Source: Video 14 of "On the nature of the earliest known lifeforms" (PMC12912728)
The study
The authors convert a Gram-positive bacterium, Exiguobacterium strain-Molly, isolated from springs in the Dead Sea, into wall-less protoplasts (EM-P). They grow these in half-strength tryptic soy broth with 7% (w/v) Dead Sea Salt at 30 °C, follow their life cycle, and compare their shapes with published images of Archaean microfossils.

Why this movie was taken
It is one of three movies (13-15) that follow the small daughter cells which the paper calls strings of daughter cells. It is a single greyscale panel of live EM-P with no fluorescent label visible; it looks like phase contrast, in which cell material appears dark and thicker or out-of-focus objects carry bright halos. Routine imaging used a ×100/1.3 objective. No clock is printed and the frame interval is not given. The caption gives the scale bar as "5mm", almost certainly 5 µm. The paper does not identify the individual objects in this field, including the larger round bodies.

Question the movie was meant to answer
How do the daughter cells and their groupings behave over time, in movement, arrangement and contact with one another?

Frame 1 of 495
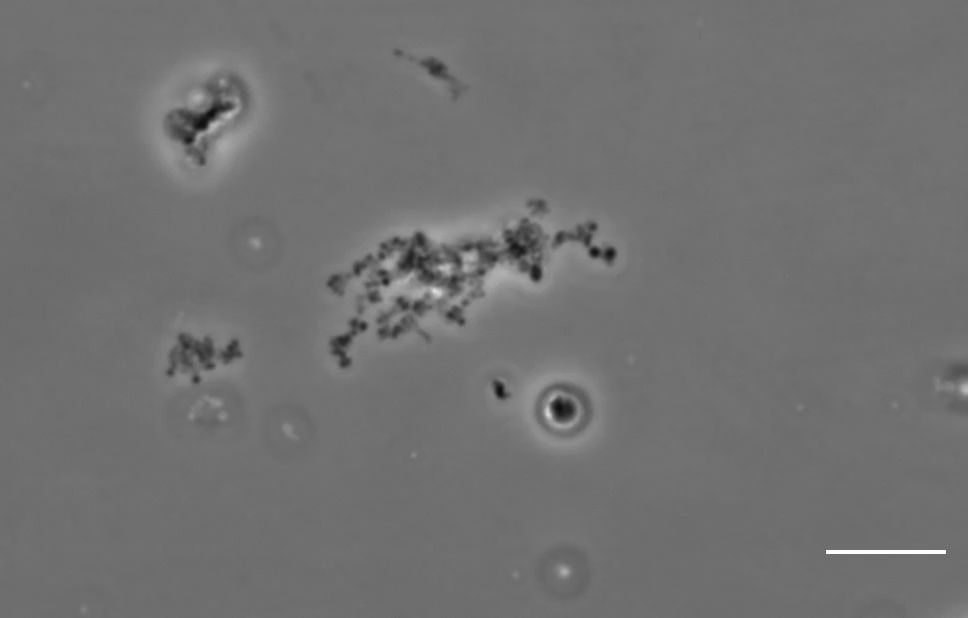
These are bacteria living without a cell wall: each Exiguobacterium protoplast is held only by its membrane, so lipid mechanics and osmotic balance with the salty medium largely set its shape. Walled bacteria divide with an FtsZ-guided septum. In other wall-less cells, such as L-forms, excess membrane lets the cell bleb, form tubes and break into progeny without FtsZ [PMC4244569]. Earlier work on these same protoplasts describes hollow filaments that receive cytoplasm, bead up into strings of daughters joined by membrane tethers, detach and then fragment [PMC10963365]. The movie asks what such daughters do next: whether they stay tethered, separate, rearrange or make new contacts.

At the start most daughters are still grouped. Dark beads roughly half a micrometre wide form a loose, branching network about 12 µm long, with short chains projecting from its edges and a smaller cluster nearby. Beads that keep their outlines while touching suggest membranes that adhere or remain joined by thin bridges rather than fuse, though phase contrast rarely separates these options. One spindle-shaped group with thin tails may be a stretched string. Beside the network, a small dark fragment lies near a larger round body with a dense core; this could be a parent-like cell holding internal material, but its rings may be partly defocus. One frame cannot show whether anything moves, or by what force.

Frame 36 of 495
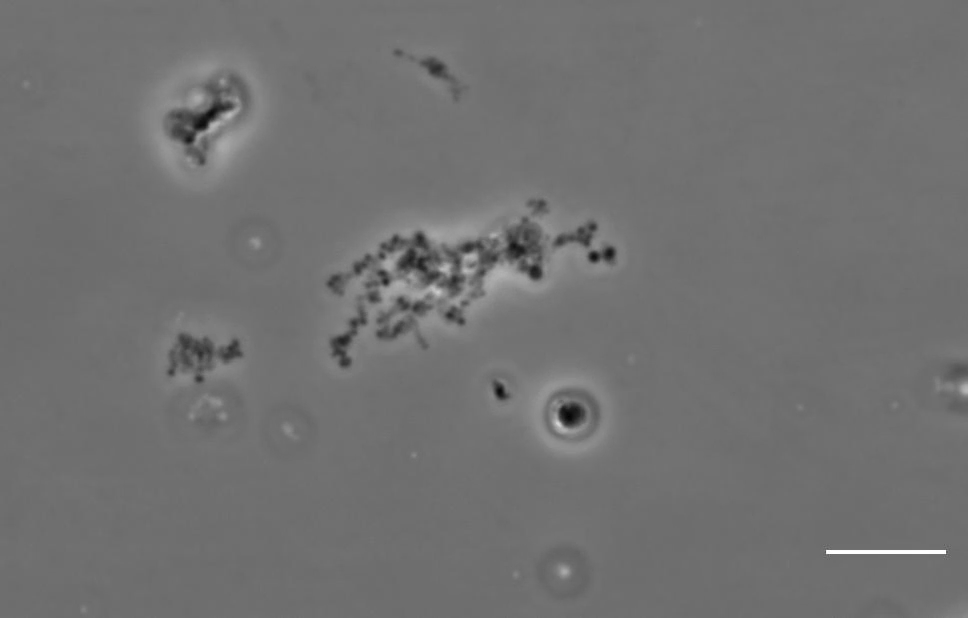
The daughters stay held in their groups while their loose parts jiggle, as expected if adhesion or thin membrane links resist thermal motion. The network and the smaller cluster keep their outlines, and most beads keep their neighbours. At the network's lower edge, a short, thin process swings and bends back and forth about a fixed base, so it is flexible and anchored at one end. It could be a membrane tether or a chain too fine to resolve. One daughter of the smaller cluster hangs from it on a thin, pale stalk and sways from side to side, which points to a physical link rather than mere closeness. At the network's far tip, the outer of two dark beads hardly moves while the inner one swings beside it, which favours a pliable link over a rigid one.

The round body is freer: it wavers slightly, then ends about 0.4 µm farther from the nearby fragment. Its neighbours hardly move, so stage drift cannot explain this. The small, irregular path fits Brownian motion of an unattached body, perhaps with weak local flow, and gives no sign of swimming. The dense core travels with its surrounding ring, but this does not settle whether that ring is a cell boundary.

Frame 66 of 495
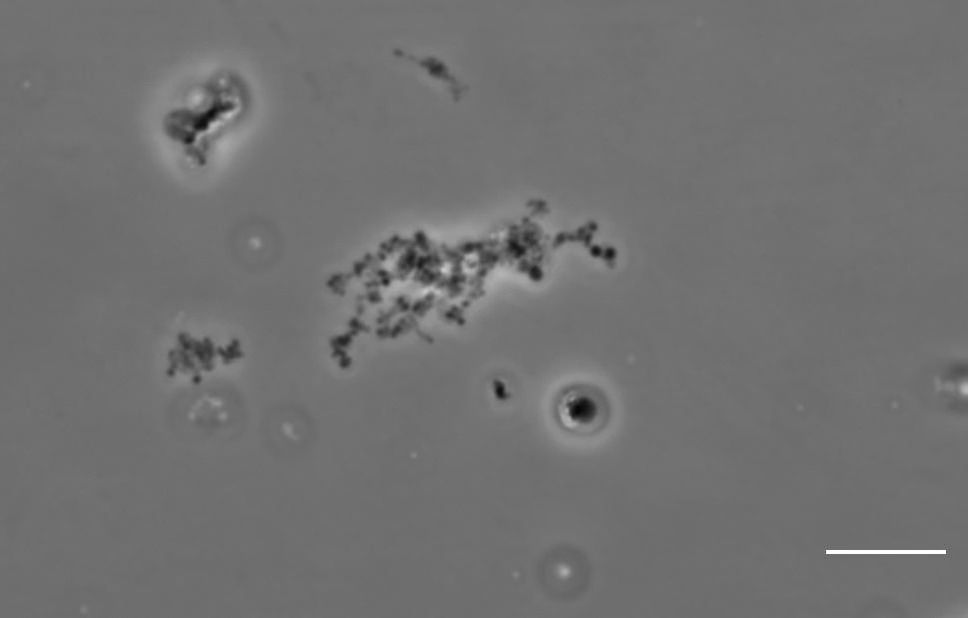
The daughter groups remain intact while their free ends keep flexing, so the attachments seem strong enough to hold neighbours together but loose enough to pivot. The thin process under the network swings sideways and partly back from the same base. At the far tip, the inner bead swings from one side of the nearly motionless outer bead to the other, reversing the pair's tilt without separating. This back-and-forth motion favours thermal bending over directed movement, and no daughter visibly detaches or joins another group.

The round body travels about 0.5 µm and ends about 0.4 µm farther from the small fragment, which stays put, so any stable tether between them is unlikely. It moves in uneven steps, but again ends farther away; weak flow added to Brownian motion is plausible, and two intervals are too few to tell. Its core stays within the ring as the ring pales and the bright crescent beside the core widens. The body has probably rotated or shifted in height, which alters phase contrast, so this is not evidence of growth or release of contents.

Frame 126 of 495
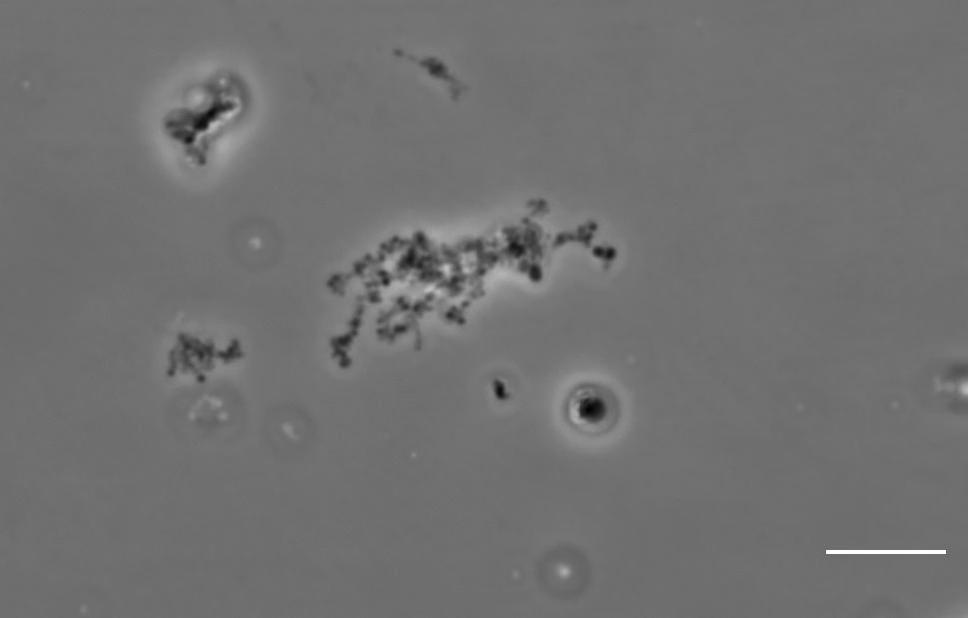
The strings behave like flexible, multi-jointed chains, with daughters that pivot on their neighbours without letting go. At the network's far tip, the inner bead draws in until its centre lies about 0.5 µm from the outer one, down from about 0.6 µm, and dims on the way while the outer bead stays put. It has probably swung partly out of the focal plane, and both beads still show as separate bodies. A side branch on the chain at the opposite end swings into line with that chain. The thin process shortens briefly to a stub, probably tipping in depth, then hangs nearly straight down from the same base. Reversible swings like these fit thermal bending of soft links; no daughter leaves or joins a group.

Inside the rounded lobe of the large irregular body beyond the network, dark spots about 0.3 µm across shift about while the lobe keeps its outline. They may be granules or small daughters loose in a vesicle; daughters formed inside vesicles of these protoplasts are known to be highly mobile [PMC10963365].

The round body lingers, slips slightly back, then moves late, ending about 0.4 µm farther from the stationary fragment. A third net shift in the same direction strengthens the case for weak drift added to Brownian motion. Its ring darkens midway and pales again, supporting a change in height or orientation rather than growth.

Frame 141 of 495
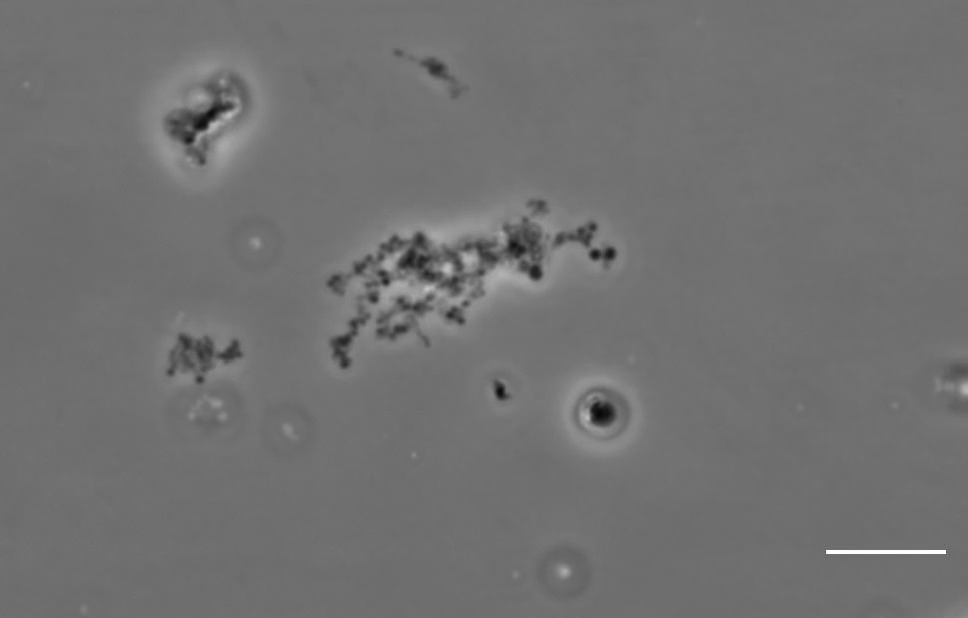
The daughters keep flexing without parting, and the far-tip pair now shows that its overlap was not fusion. The inner bead first closes further on the outer one, to about 0.4 µm between centres, then swings away until both stand side by side as distinct bodies about 0.6 µm apart, with the fainter element still beneath. Phase contrast does not show whether their membranes touched or one bead merely passed above or below the edge of the other. The slight gap now between them would suit a thin bridge, but none is resolved. Elsewhere, the thin process hangs down for most of the interval, then swings late toward the round body's side, and the side branch on the chain at the opposite end kinks out again. Such uncoordinated motions fit thermal bending at soft joints.

The round body moves about 0.4 µm farther from the stationary fragment, in small, similar steps. It covers in 15 frames what took 60 before, so if drift contributes, its net effect is far from constant; Brownian motion or changing flow could explain this. Its core and ring still travel together.

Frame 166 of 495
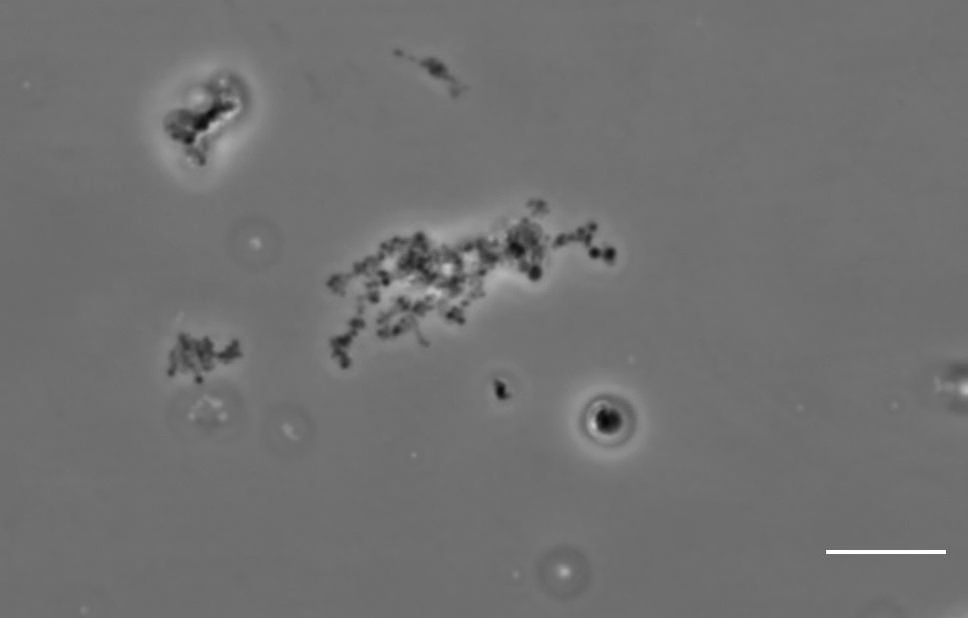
The daughters neither separate nor regroup: their joints keep flexing, and the groups hold. The far-tip pair, which had just swung apart, stays side by side for the whole interval as two distinct beads, with only a slight change in tilt and spacing. The fainter element beneath them becomes harder to see, probably because it has swung out of focus. The thin process swings toward vertical, back out and partly down again, but always leans toward the round body's side, so it fluctuates about a leaning rest position, as a soft filament anchored at its base would.

The round body travels about 0.4 µm, at first in small steps away from the stationary fragment. Its largest step comes last and turns, carrying it mainly away from the network. That turn weakens the idea of steady drift in one direction, though Brownian motion with variable flow still fits. Its core stays inside the ring and keeps a notched edge, while the ring darkens slightly; the body has probably turned or changed height a little. A lobed core could also mean several packed internal bodies, but phase contrast cannot resolve that.

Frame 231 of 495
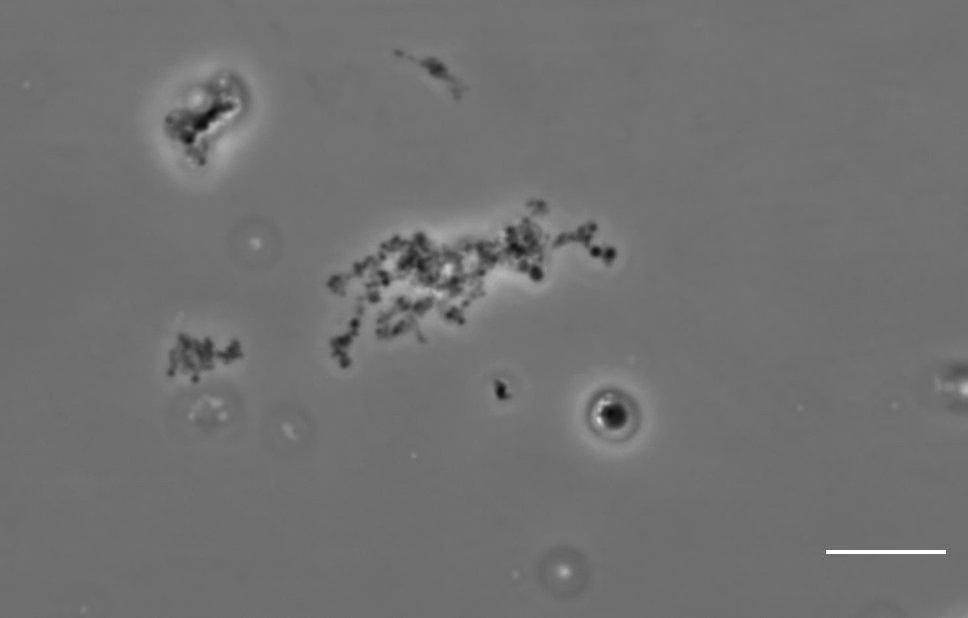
The daughters remain linked but mobile, with no separation or fusion visible. At the far tip, the inner bead dims and draws in to about 0.5 µm from the outer bead early on, then swings back out and ends side by side with it. This is another close approach that reverses, and the outer bead again stays put, so the inner daughter probably does most of the swinging, partly in depth. The thin process alternates between hanging nearly straight down and leaning toward the round body's side, always from the same base. Such repeated reversals suggest soft joints that store little lasting change: thermal motion bends them, while adhesion or thin bridges keep neighbours together. In the irregular body's lobe, one dark spot stays distinct for much of the interval as it wanders near the edge without leaving, so it seems confined there.

The round body pauses for the first third of the interval, then shifts about 0.4 µm, partly back toward the network and about 0.2 µm farther from the stationary fragment. This undoes its sideways turn but not its outward progress. Every interval so far has ended farther away, which unbiased Brownian motion explains poorly, so weak, uneven flow probably adds to it. Its notched core regains a smooth, round outline and the bright crescent beside it looks more granular. The notch therefore probably reflected orientation or focus, which weakens the case for a lobed core about to divide or release contents.

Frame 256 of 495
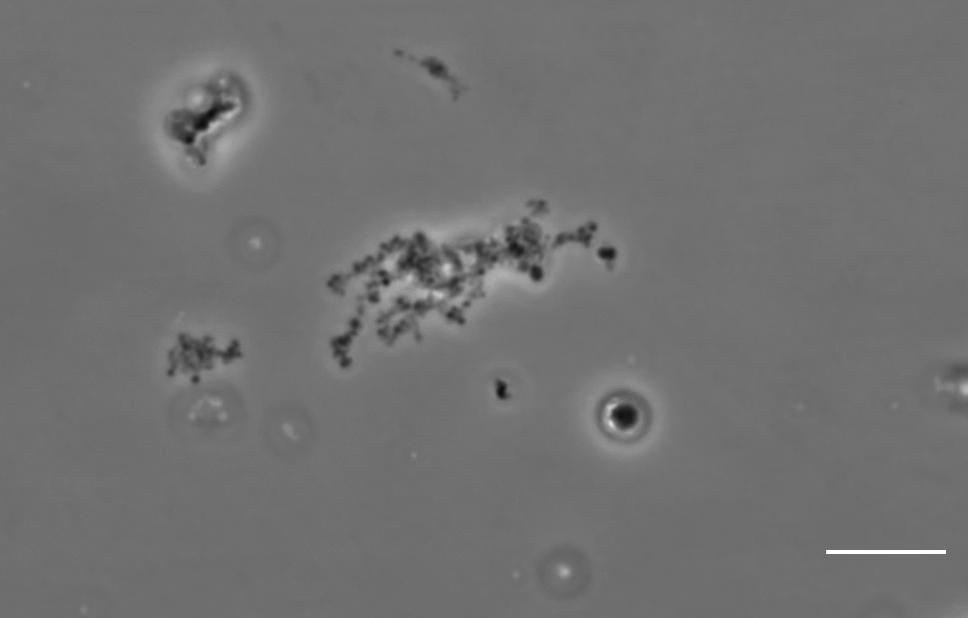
The inner far-tip daughter swings the farthest yet, folding in against its partner. The pair stays side by side for most of the interval, while the fainter element beneath it comes back into view. The inner bead then dips, dims and closes in quickly until only about 0.3 µm separates the centres, less than one bead's width. Because the pair separated intact after earlier overlaps, this is probably one bead passing partly above or below the other, not fusion. The outer bead stays fixed, and the chain behind them does not follow as the inner bead pulls away from it, so the inner daughter looks hinged mainly to its partner; any thread to the chain must be slack. The fainter element may be a small third daughter or a membrane remnant. The thin process swings toward the round body's side and back down more than once, still held at its base.

The round body moves about 0.5 µm, ending about 0.4 µm farther from the stationary fragment, with its largest step first. Every interval so far has ended farther away, which continues to fit weak, uneven flow added to Brownian motion.

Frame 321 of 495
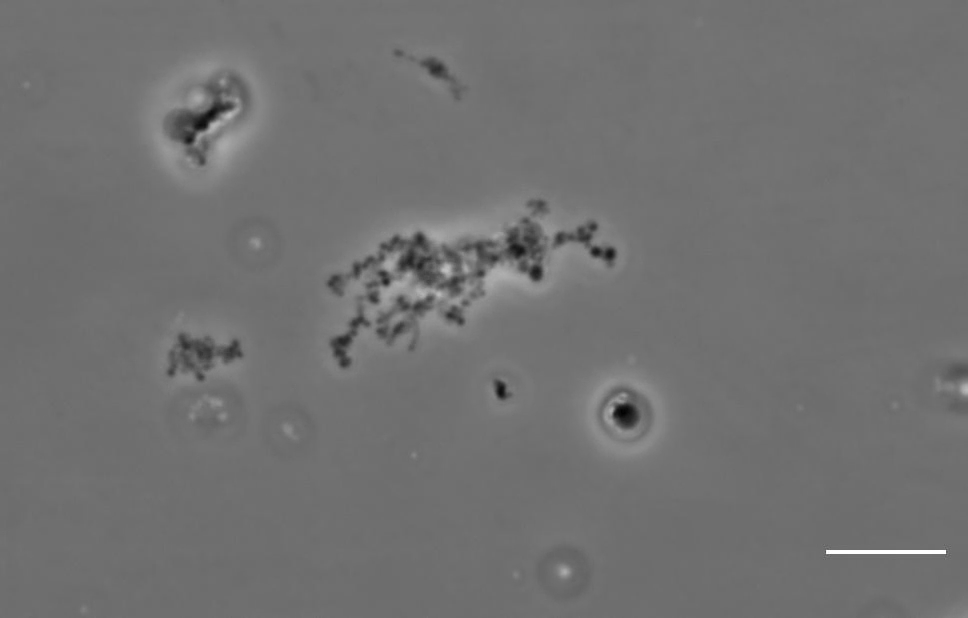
The far-tip daughters separate again from their deepest overlap, supporting the reading that the inner one turns on a soft joint rather than fuses. The beads sit closest just after the interval opens, at under 0.3 µm between centres, then part early and stay side by side for most of it. Late on they tilt into line with the chain behind them, briefly close to about 0.5 µm, and part again. The thin process swings toward straight down and for the first time hooks the opposite way, ending gently curved from the same base, so it bends along its length as a flexible filament would. The side branch on the opposite chain unfolds to show a second bead, another soft joint. No daughter leaves or joins a group.

The round body wanders within about 0.2 µm, at one point that much nearer the fragment, and ends almost where it began. This is the first interval without a clear net shift, so any flow is weak or intermittent and Brownian motion matters more. Its bright crescent breaks into granules that extend over the top of the core, probably through rotation or refocusing, although moving internal granules are possible. The irregular body's lobe turns evenly grey with its outline unchanged, so the dark spots that moved inside it have probably drifted out of focus rather than been released.

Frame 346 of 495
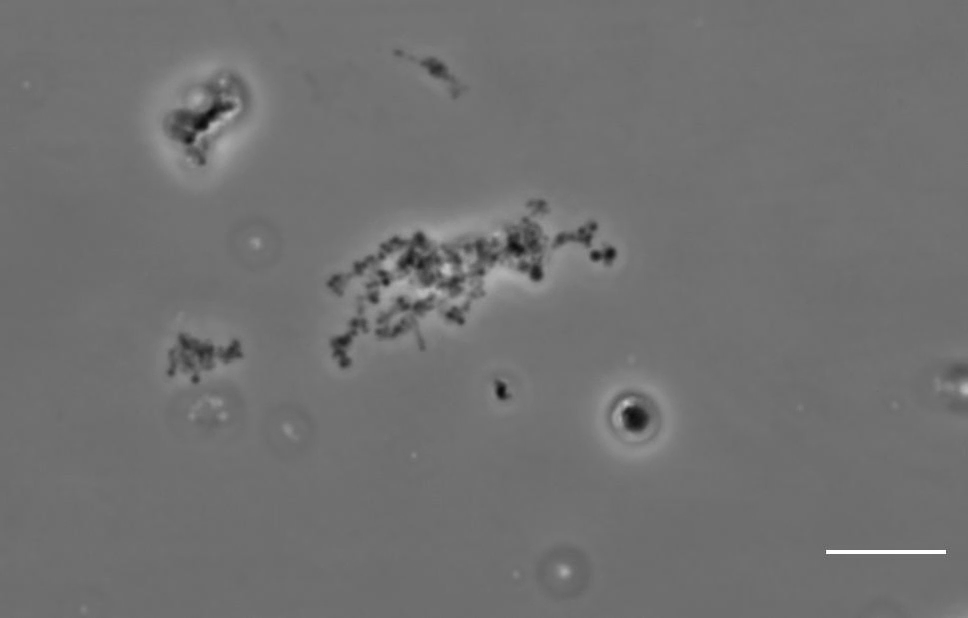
The far-tip daughters pivot again without coming apart. Early on, the inner bead swings away from the chain behind it and the pair's tilt reverses; it then dims and closes to about 0.5 µm from the outer bead before both end side by side. A clearer gap now separates it from that chain. The pair stays in place because the outer bead hardly moves, so this does not show a link to the chain: the outer daughter may be stuck to the glass or held by a thread too thin or out of focus to see. The thin process straightens from its curve, then leans late toward the round body, bending as a soft filament anchored at its base would.

The round body barely moves at first, then travels about 0.5 µm in uneven steps, again mainly away from the stationary fragment. This revives weak, intermittent drift added to Brownian motion. The granules over its core give way to a compact crescent at one side, so rotation or refocusing fits better than release of contents. The irregular body's lobe keeps both its outline and its plain grey look for most of the interval, as a stable membrane-bound compartment would.

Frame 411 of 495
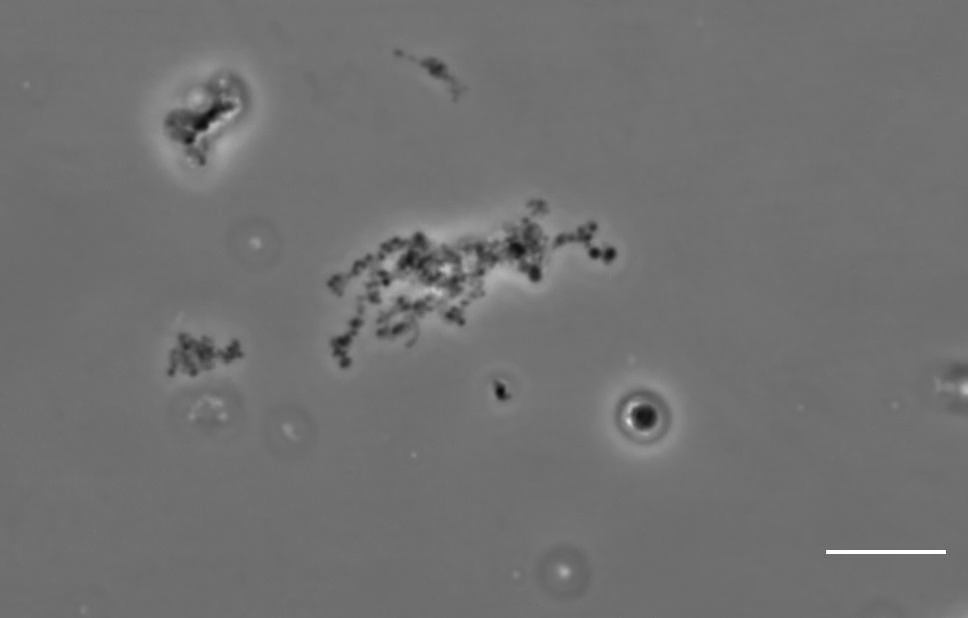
A daughter of the smaller cluster changes its arrangement: the bead that had hung on a thin stalk folds up against its group about a quarter of the way through this interval. It bobs out partly again, then ends close to the cluster's edge, roughly 0.3 µm nearer than before. A soft stalk could let it swing in by thermal motion and then stick to its neighbours, though it may simply have tipped in depth. At the far tip, the gap behind the pair narrows as the inner bead swings back toward the chain end, going from tilted to nearly level with the outer bead. The outer bead stays fixed and the chain does not move with them, so this reports a hinge between the two daughters more than a link to the chain. The thin process leans toward the round body, appears shortened at times, and ends hooked the opposite way from the same base. It therefore bends to both sides and probably also swings in depth, as a soft, thermally driven filament would.

A dark spot reappears early in the irregular body's lobe and wanders inside it, supporting confinement of its contents rather than release. The round body creeps about 0.4 µm farther from the stationary fragment with small reversals and a larger last step, which suits Brownian motion with weak flow. Its ring darkens and its core looks more compact late on, probably through a change in height or orientation rather than real shrinkage.

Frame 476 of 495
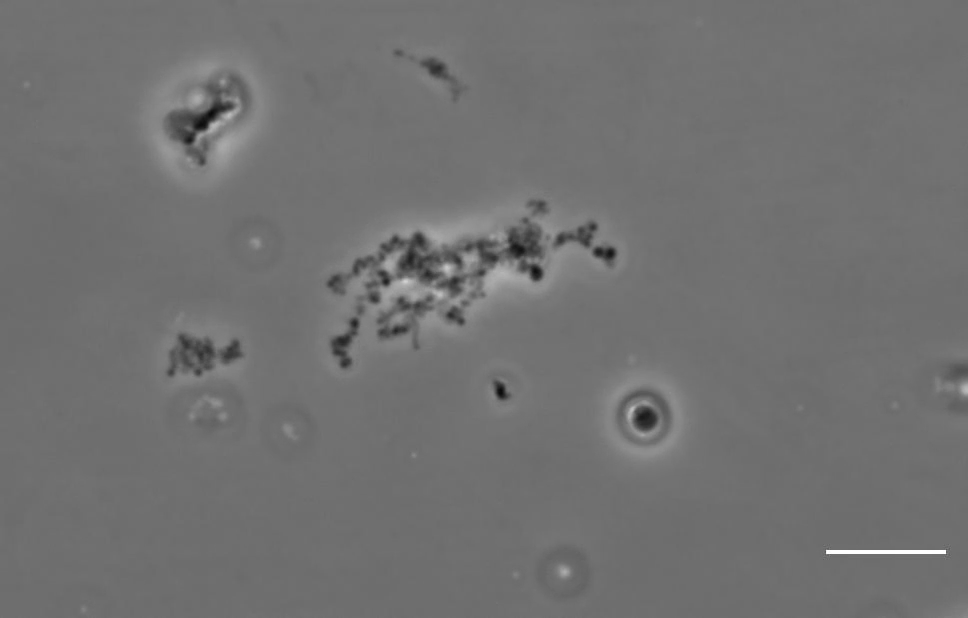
The daughters keep pivoting on their links, and nearly 500 frames in, the groups still hold without visible fusion or release. The formerly stalked daughter of the smaller cluster mostly stays tucked against its edge, shifting sideways but no longer hanging out as far as before, so this fold may be a lasting new contact. The far-tip pair rocks only gently for most of the interval, then the inner bead draws in to about 0.5 µm from the outer one, until they almost touch, with the fainter element again showing beneath them. That element often looks clearer when the pair is close, but the outer bead barely moves, so it need not be turning with them as one body. The thin process swings from its hook to straight down, hooks again midway and ends nearly straight, so its curvature is not a lasting shape.

The round body moves about 0.3 µm farther from the stationary fragment during the first third, then wanders back almost to its start. This return favours Brownian motion and leaves any flow weak or intermittent. Its bright crescent thins to a faint arc and its ring darkens further, while the core looks slightly paler but no broader; a change in height explains this more simply than growth or loss of contents.

